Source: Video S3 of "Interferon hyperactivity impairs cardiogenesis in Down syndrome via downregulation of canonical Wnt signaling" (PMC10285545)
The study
The authors turn human induced pluripotent stem cells (iPSCs), from healthy donors or from people with Down syndrome and congenital heart defects (DS/CHD), into cardiac cells in flat (monolayer) culture. They test the roles of interferon and Wnt signalling, using among other things the JAK inhibitor tofacitinib.

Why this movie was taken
It is one of three to be compared: control line C68 with DMSO (vehicle), DS/CHD line D49 with DMSO, and D49 with 1 µM JAK inhibitor. By file order this should be C68 with DMSO, day 13 after induction of differentiation; no label in the frames confirms it, and the neighbouring Video S4 (D49 with DMSO) cannot be excluded. Single greyscale panel, apparently transmitted light, no fluorescent marker described. The black corner brackets, central cross and numbers 3.3, 4 and 5 are fixed overlay marks, apparently from the microscope; the paper does not explain them. Frame interval, duration and scale are not given.

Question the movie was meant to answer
Is there any spontaneous movement in the culture at day 13, and if so where, how often and how strong?

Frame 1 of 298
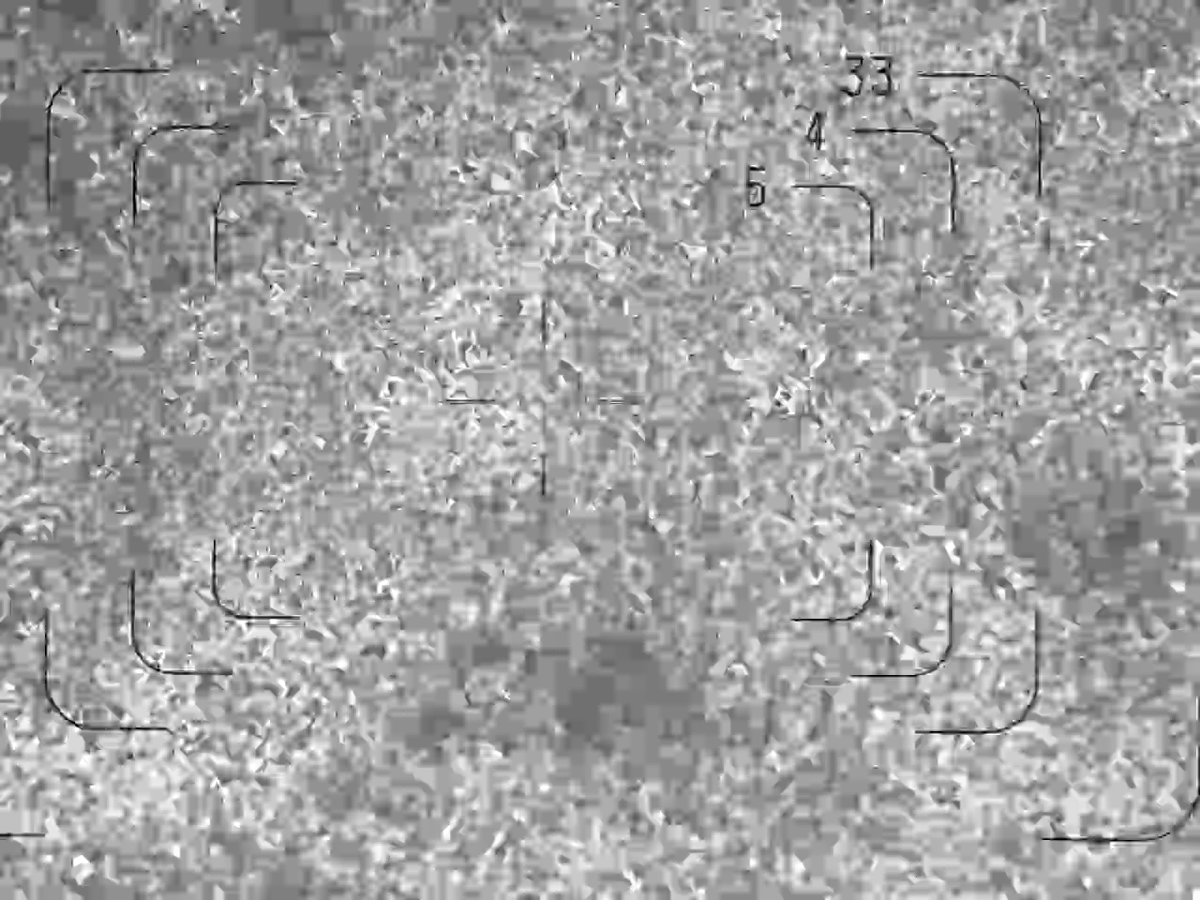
The culture is a dense sheet of iPSC-derived cells 13 days into cardiac differentiation, probably the healthy control line in vehicle. In monolayer protocols generally, Wnt signalling is first raised to make mesoderm and then lowered to let cardiac progenitors form; by about this age such sheets usually mix cardiomyocytes with non-muscle cells. Young cardiomyocytes often fire spontaneously: pacemaker currents and calcium cycling depolarise the membrane, calcium rises, and sarcomeres shorten. Gap junctions pass the depolarisation on, so coupled cells contract together and tug passive neighbours.

Chromosome 21 carries four interferon-receptor subunit genes, so trisomic cells can over-respond to interferon through JAK–STAT signalling. The comparison asks whether this impairs cardiac differentiation, perhaps through Wnt, and whether JAK inhibition restores it. Beating is the functional readout.

Here the cells cover essentially the whole field without clear gaps, as the continuous granular, refractile texture shows. A few darker, smoother areas, at the lower centre and right, may be thicker, piled-up tissue or simply out of focus. Heavy compression hides cell borders and sarcomeres, so cardiomyocytes cannot be identified by shape. One frame cannot tell a resting sheet from one in mid-contraction; the test is whether patches shorten and return repeatedly.

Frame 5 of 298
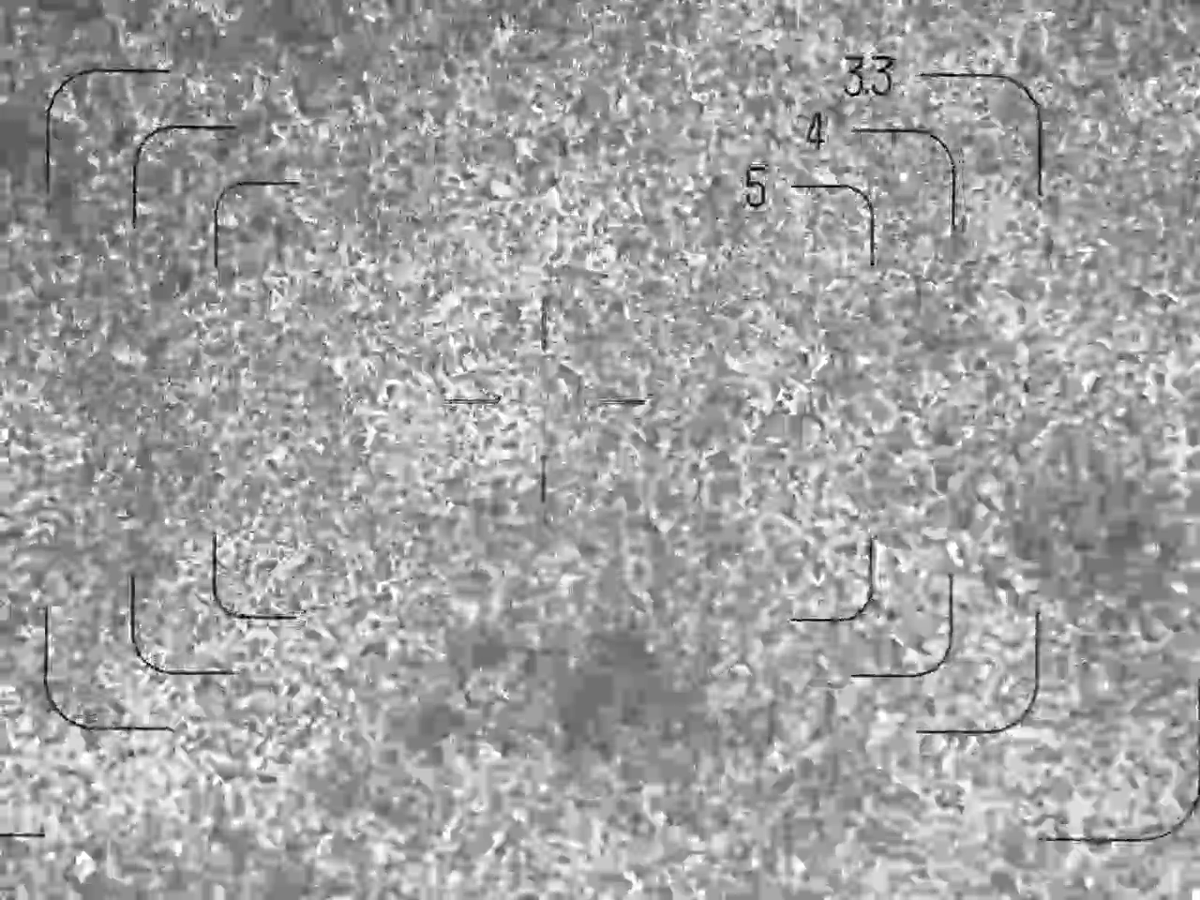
The sheet beats within these five frames, so it contains working cardiomyocytes. Tissue at the left of the field starts moving by frame 2, down and to the left, while the right edge is still almost unmoved; by frame 3 nearly the whole sheet has been pulled toward the lower part of the field. The pull is largest above the centre, where cells travel about 1% of the field's width, and small near the dark lower-central patch. By frame 5 recoil has recovered part of it. The coarse early encoding hides this from a casual look, because the texture sharpens at the same time.

A fast pull that arrives later on the right than on the left fits depolarisation spreading through gap junctions, with calcium then activating sarcomeres along its path; neither was imaged. In other iPSC-cardiomyocyte sheets, however, the order of mechanical movement did not always follow the electrical order (PMC7511828), so the left side need not be the pacemaker. Passive cells are probably dragged along too.

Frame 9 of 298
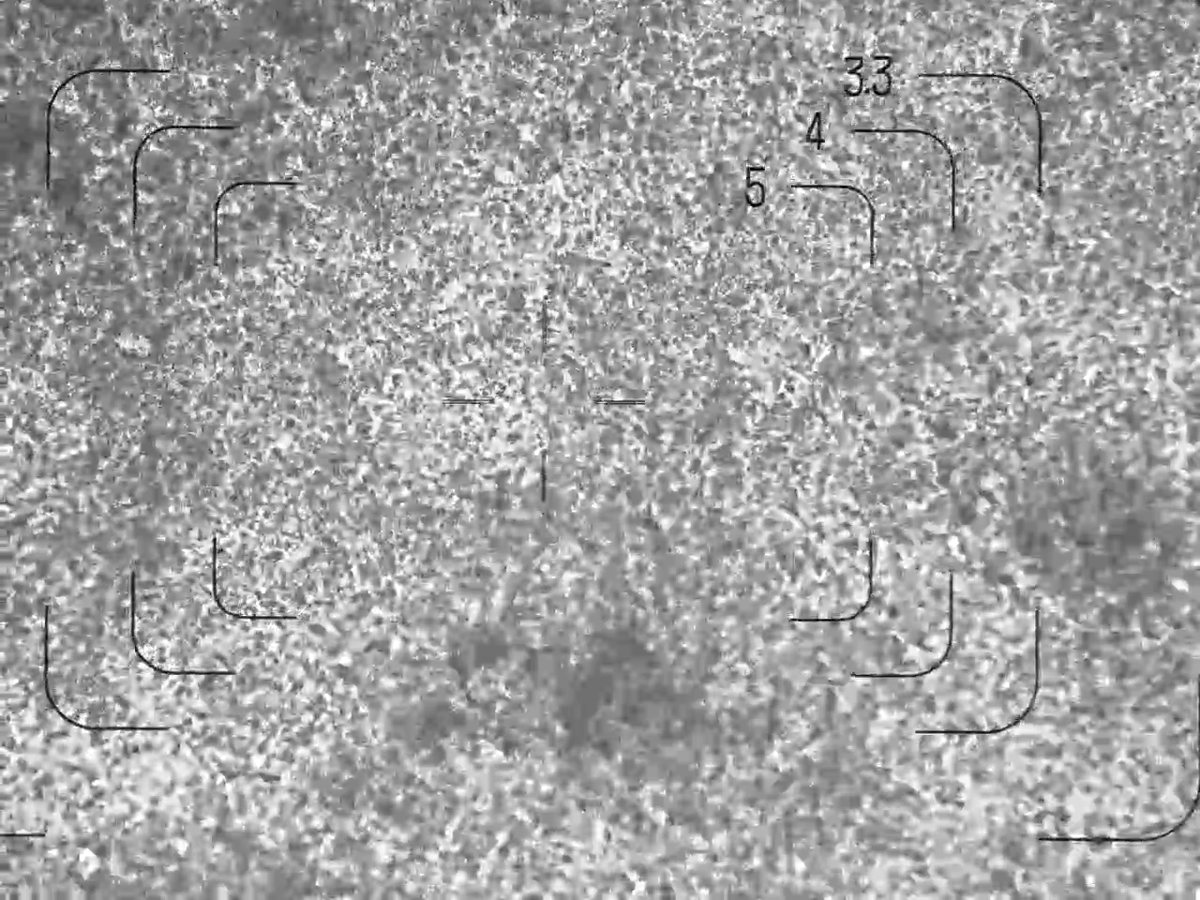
The sheet is relaxing, and it goes past its starting position. At frame 5 the cells above the centre are still well displaced toward the lower part of the field; they recoil steadily, cross their frame 1 position near frame 8, and by frame 9 lie on the opposite side of it. The left-hand tissue crosses first and the right-hand tissue about a frame later, the order in which the pull arrived.

The recoil slows and then speeds up again at the crossing, so it is not one smooth elastic return. A soft sheet stuck to a dish should be too heavily damped to swing past rest by inertia. The second movement is therefore probably driven: muscle in and near the field may relax while muscle elsewhere, perhaps outside the view, is still shortened and pulls the sheet the other way. Calcium removal would set the timing of that release, but this movie does not report calcium.

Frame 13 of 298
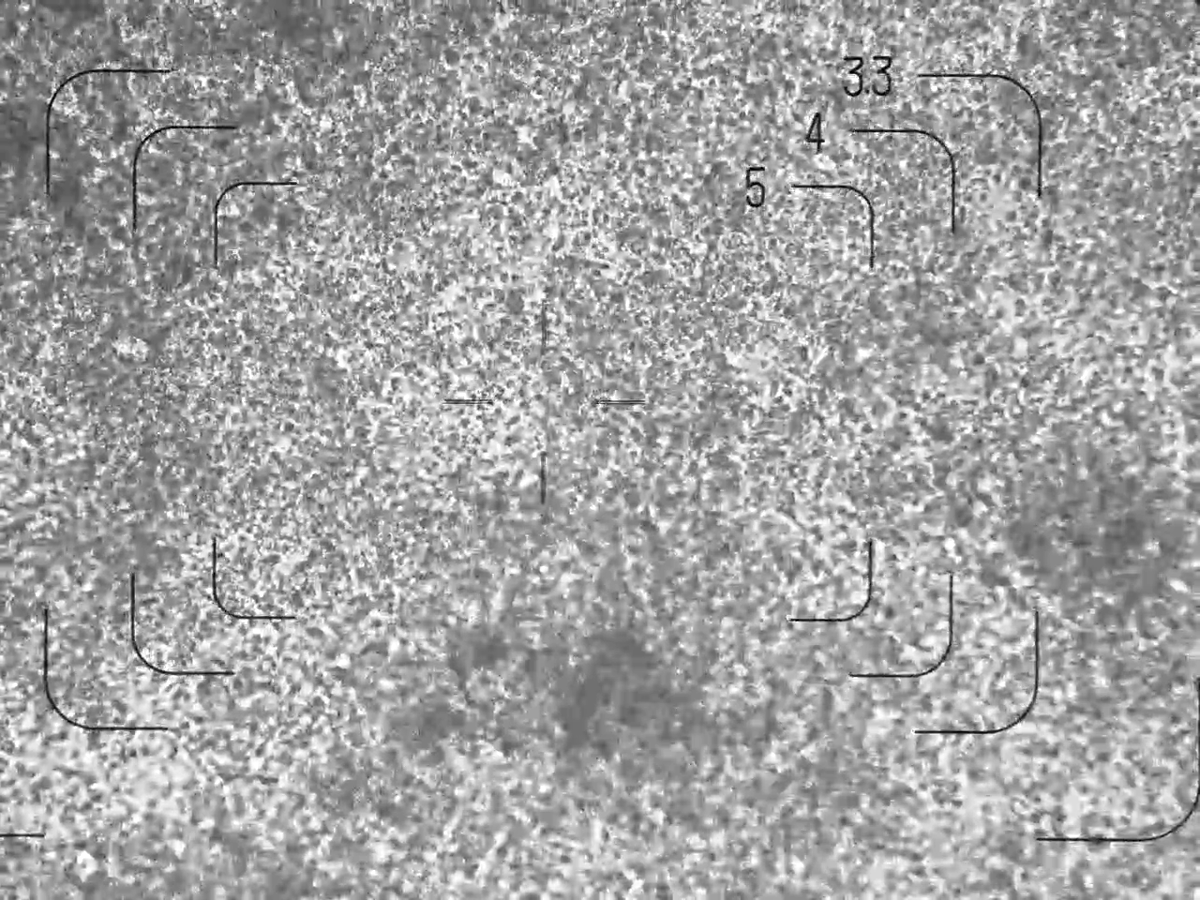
The sheet finishes its reverse excursion and begins to settle. Cells above the centre reach their farthest point away from the direction of the first pull at about frames 10–11, roughly two-thirds as far as that pull carried them, then creep back; by frame 13 about half of this remains. The left-hand tissue turns back a frame or so sooner. Cells near the dark lower-central patch hardly take part, so the motion is a deformation of the sheet rather than a shift of the dish.

The return is slow and decelerating, unlike the abrupt pull, which suggests passive viscoelastic recovery or a late, slow phase of relaxation. Other iPSC-cardiomyocyte sheets show fast and slow relaxation phases, the slow one tentatively linked to calcium extrusion by the sodium–calcium exchanger (PMC7511828). Which applies here cannot be told from movement alone.

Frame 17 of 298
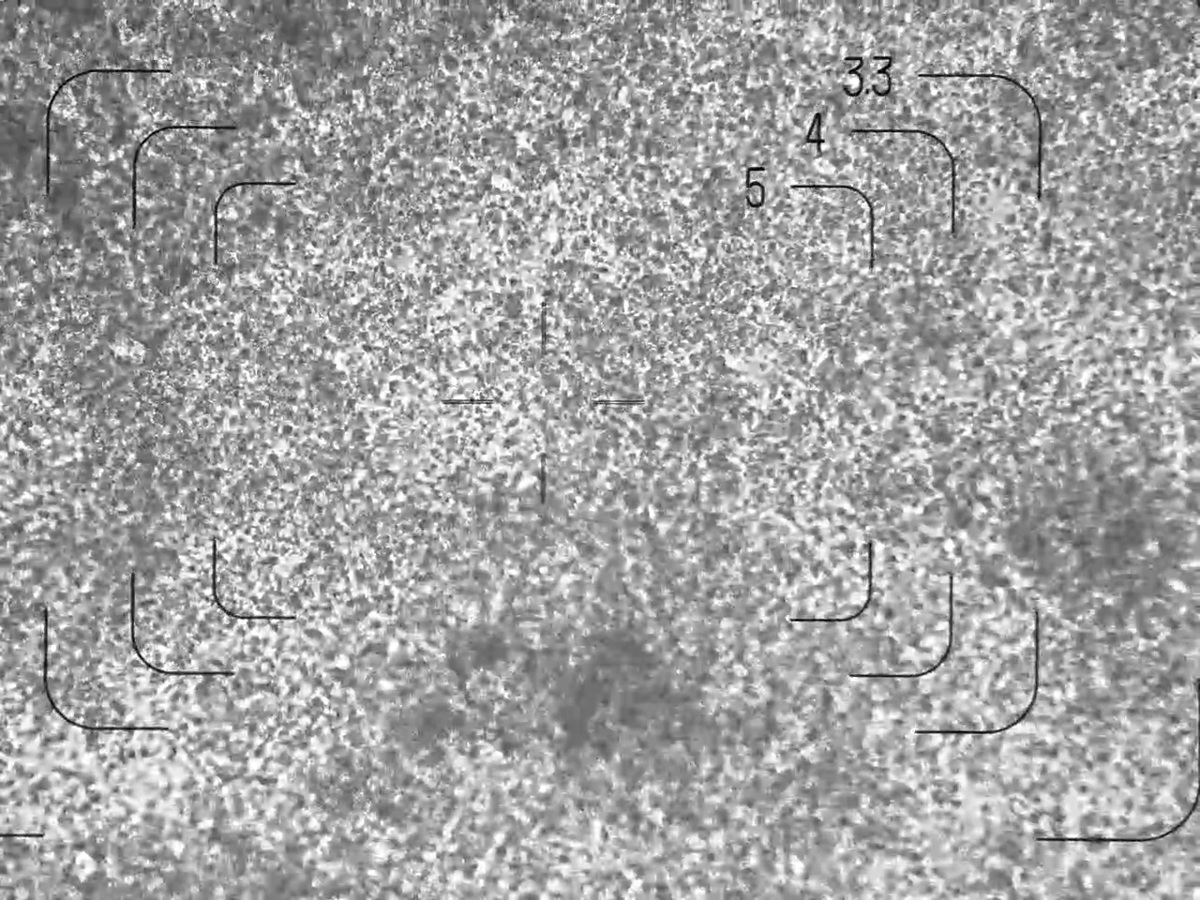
The sheet comes to rest and is just starting to move again. Between frames 13 and 16 the last of the reverse displacement fades and the cells settle close to where they were in frame 1, so the beat left no visible lasting deformation. This short stretch near frame 16 is the true mechanical rest between beats, when sarcomeres are probably relaxed and pacemaker currents bring the cells back to threshold.

At frame 17 a bright cell at the left of the field edges slightly down and left, while cells at the centre and right stay put. It is the same place and direction in which the first pull began, about 16 frames earlier. The shift is small, but it is local and correctly directed, so it probably marks the onset of a second beat rather than compression.

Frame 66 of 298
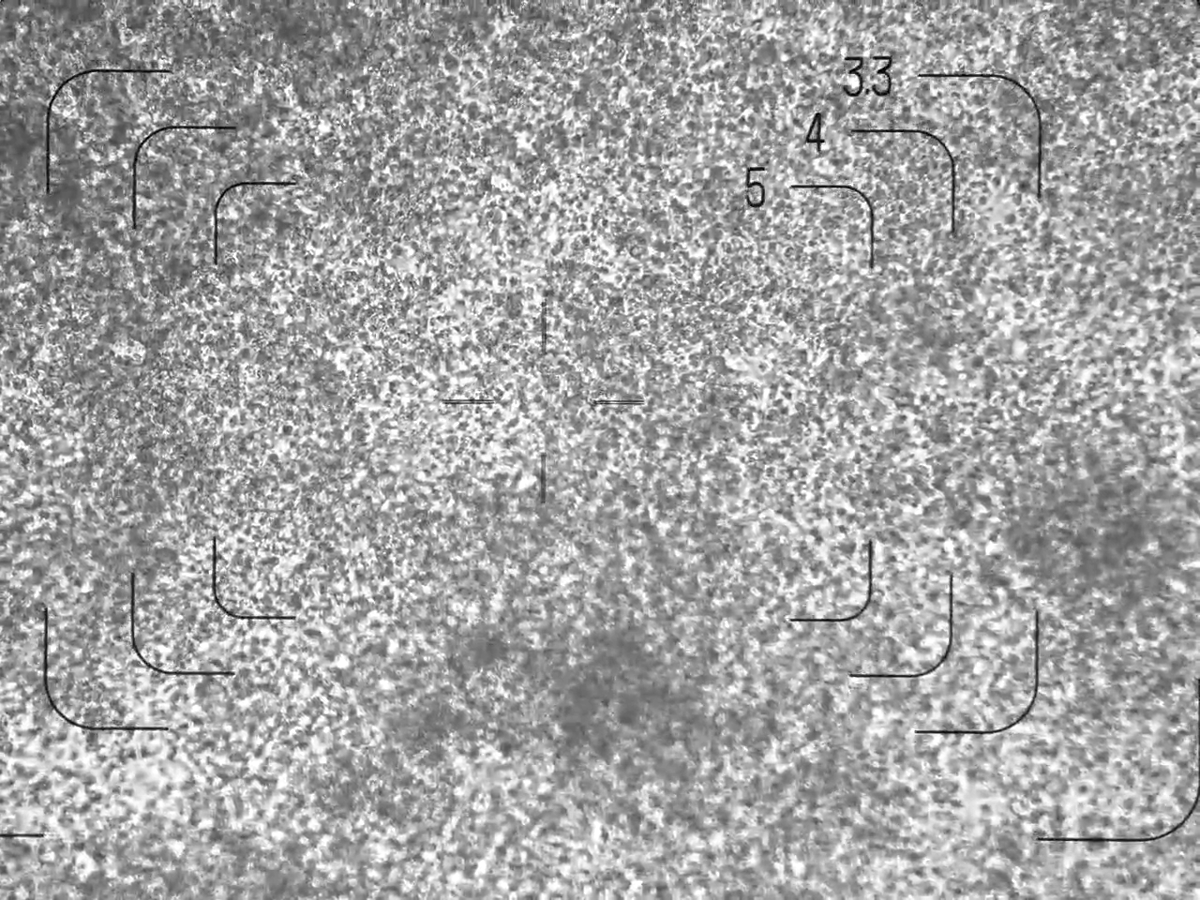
The sheet beats three times here, with peak pulls near frames 19, 36 and 52, so contraction recurs about every 16 frames. In the last cycle the left edge starts at frame 50, the left half is moving down and left by 51, and nearly the whole field by 52: the movement crosses the field in one to two frames. Cells above the centre travel farthest, just over 1% of the field's width, while the dark lower-central patch moves little, which argues against a bumped dish. Tissue just above the centre is squeezed by about 3%, so active muscle may lie there.

Much of the pull is gone by 55. The cells then pass their resting position at about 56–57, swing the opposite way until about 58–60, and creep back by 64–65, repeating the earlier sequence. Such a repeatable two-step relaxation suggests muscle in different places relaxing at different times, with passive neighbours carried along. At 66 the left edge is only just starting to move again. The sheet returns to the same arrangement each time, so the deformation is elastic.

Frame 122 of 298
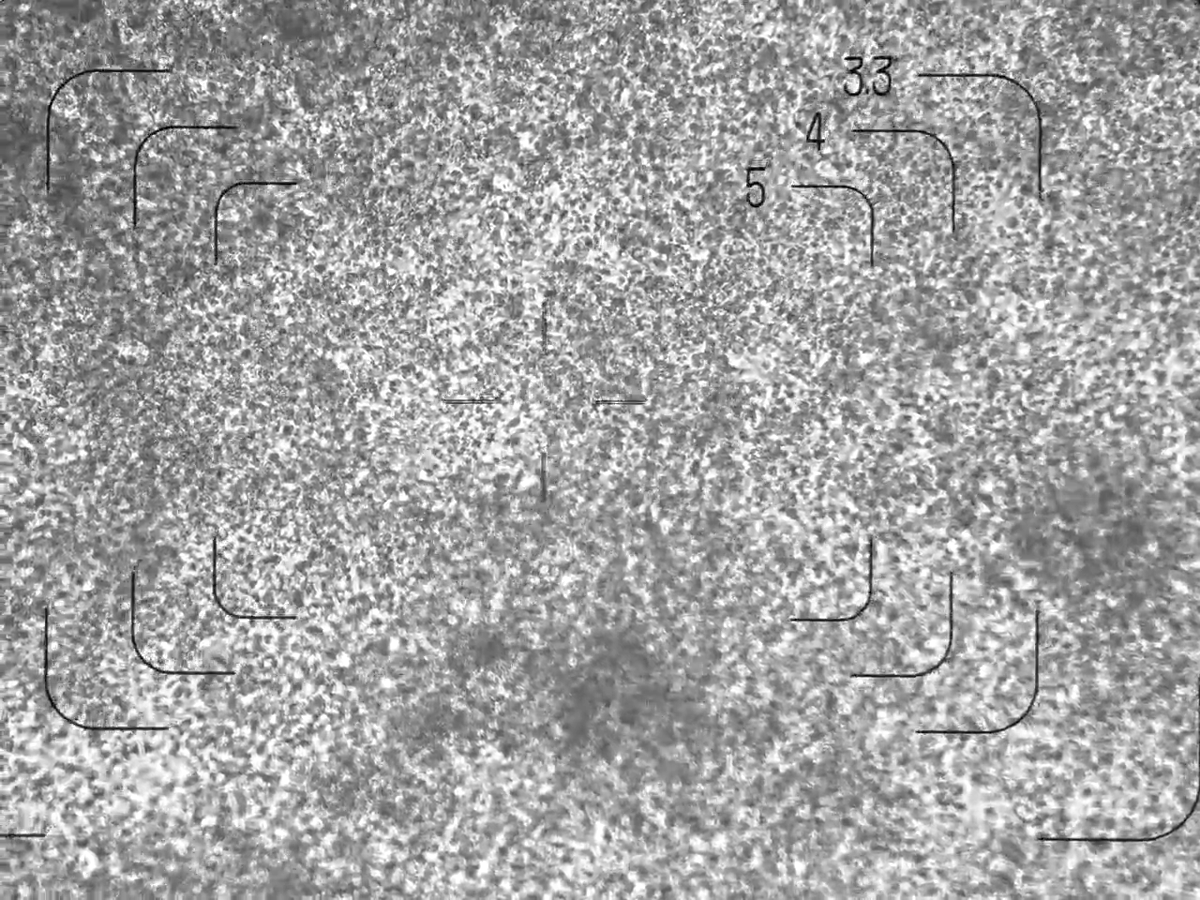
The sheet beats four more times, with peak pulls near frames 68, 85, 101 and 117, keeping the 16–17-frame interval. Each has the size and direction of those before, as expected if the same coupled cardiomyocytes fire each time and shorten as calcium rises.

The cells are not still between the last two beats. At frame 106 the tissue is swinging to the far side of its resting position, reaches its limit near 108, and creeps back to rest by about 113–115. The left edge then starts the next pull, and by 117–118 cells left of and above the centre have been carried toward the lower part of the field; most have recoiled by 122. True rest lasts only two or three frames per cycle.

Cells above the centre again travel much farther than those just below it, so the tissue between is compressed, probably by active muscle there, although firmer anchorage below could give the same gradient. The resting arrangement matches the start of the stretch, with no lasting rearrangement, and nothing here identifies the cell line or treatment.

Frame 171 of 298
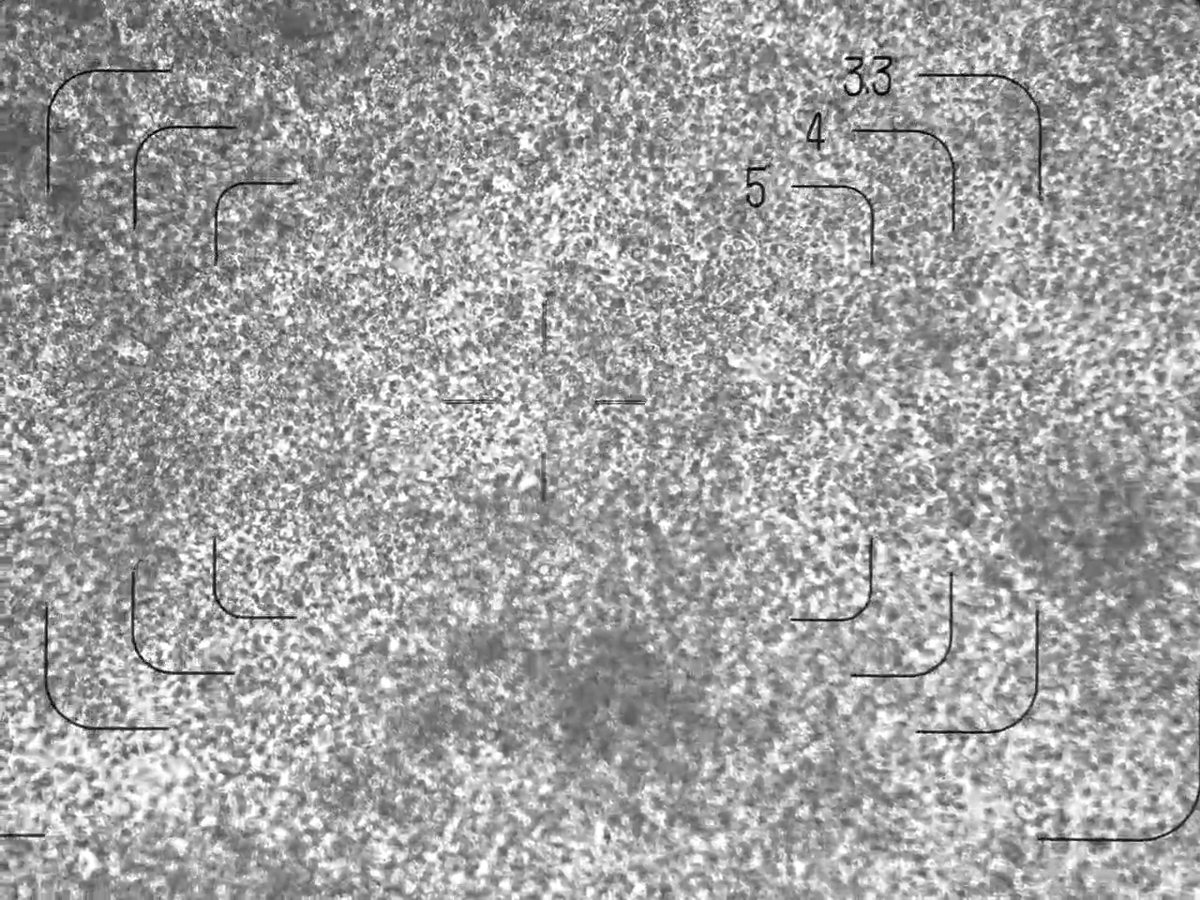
The sheet is still beating in the same way, with peak pulls near frames 134, 150 and 166. After the beat at 150 the tissue recoils, swings beyond rest until about 157, creeps back to rest by 162–164, and is pulled again, from the left first, by 165–167; by 171 it is crossing its resting position once more. The elongated bright cell just below the centre moves much less than cells above, repeating the earlier gradient. The same coupled cardiomyocytes probably drive each beat, pulling against tissue that is anchored or shortening near the centre.

The interval stays at 16–17 frames with no beat missed or added, as expected if one dominant pacemaker site resets the coupled muscle each cycle, though its position is not shown. The rested tissue matches that at the end of the previous stretch, so relaxation still restores the sheet fully, with no visible remodelling or loss of activity.

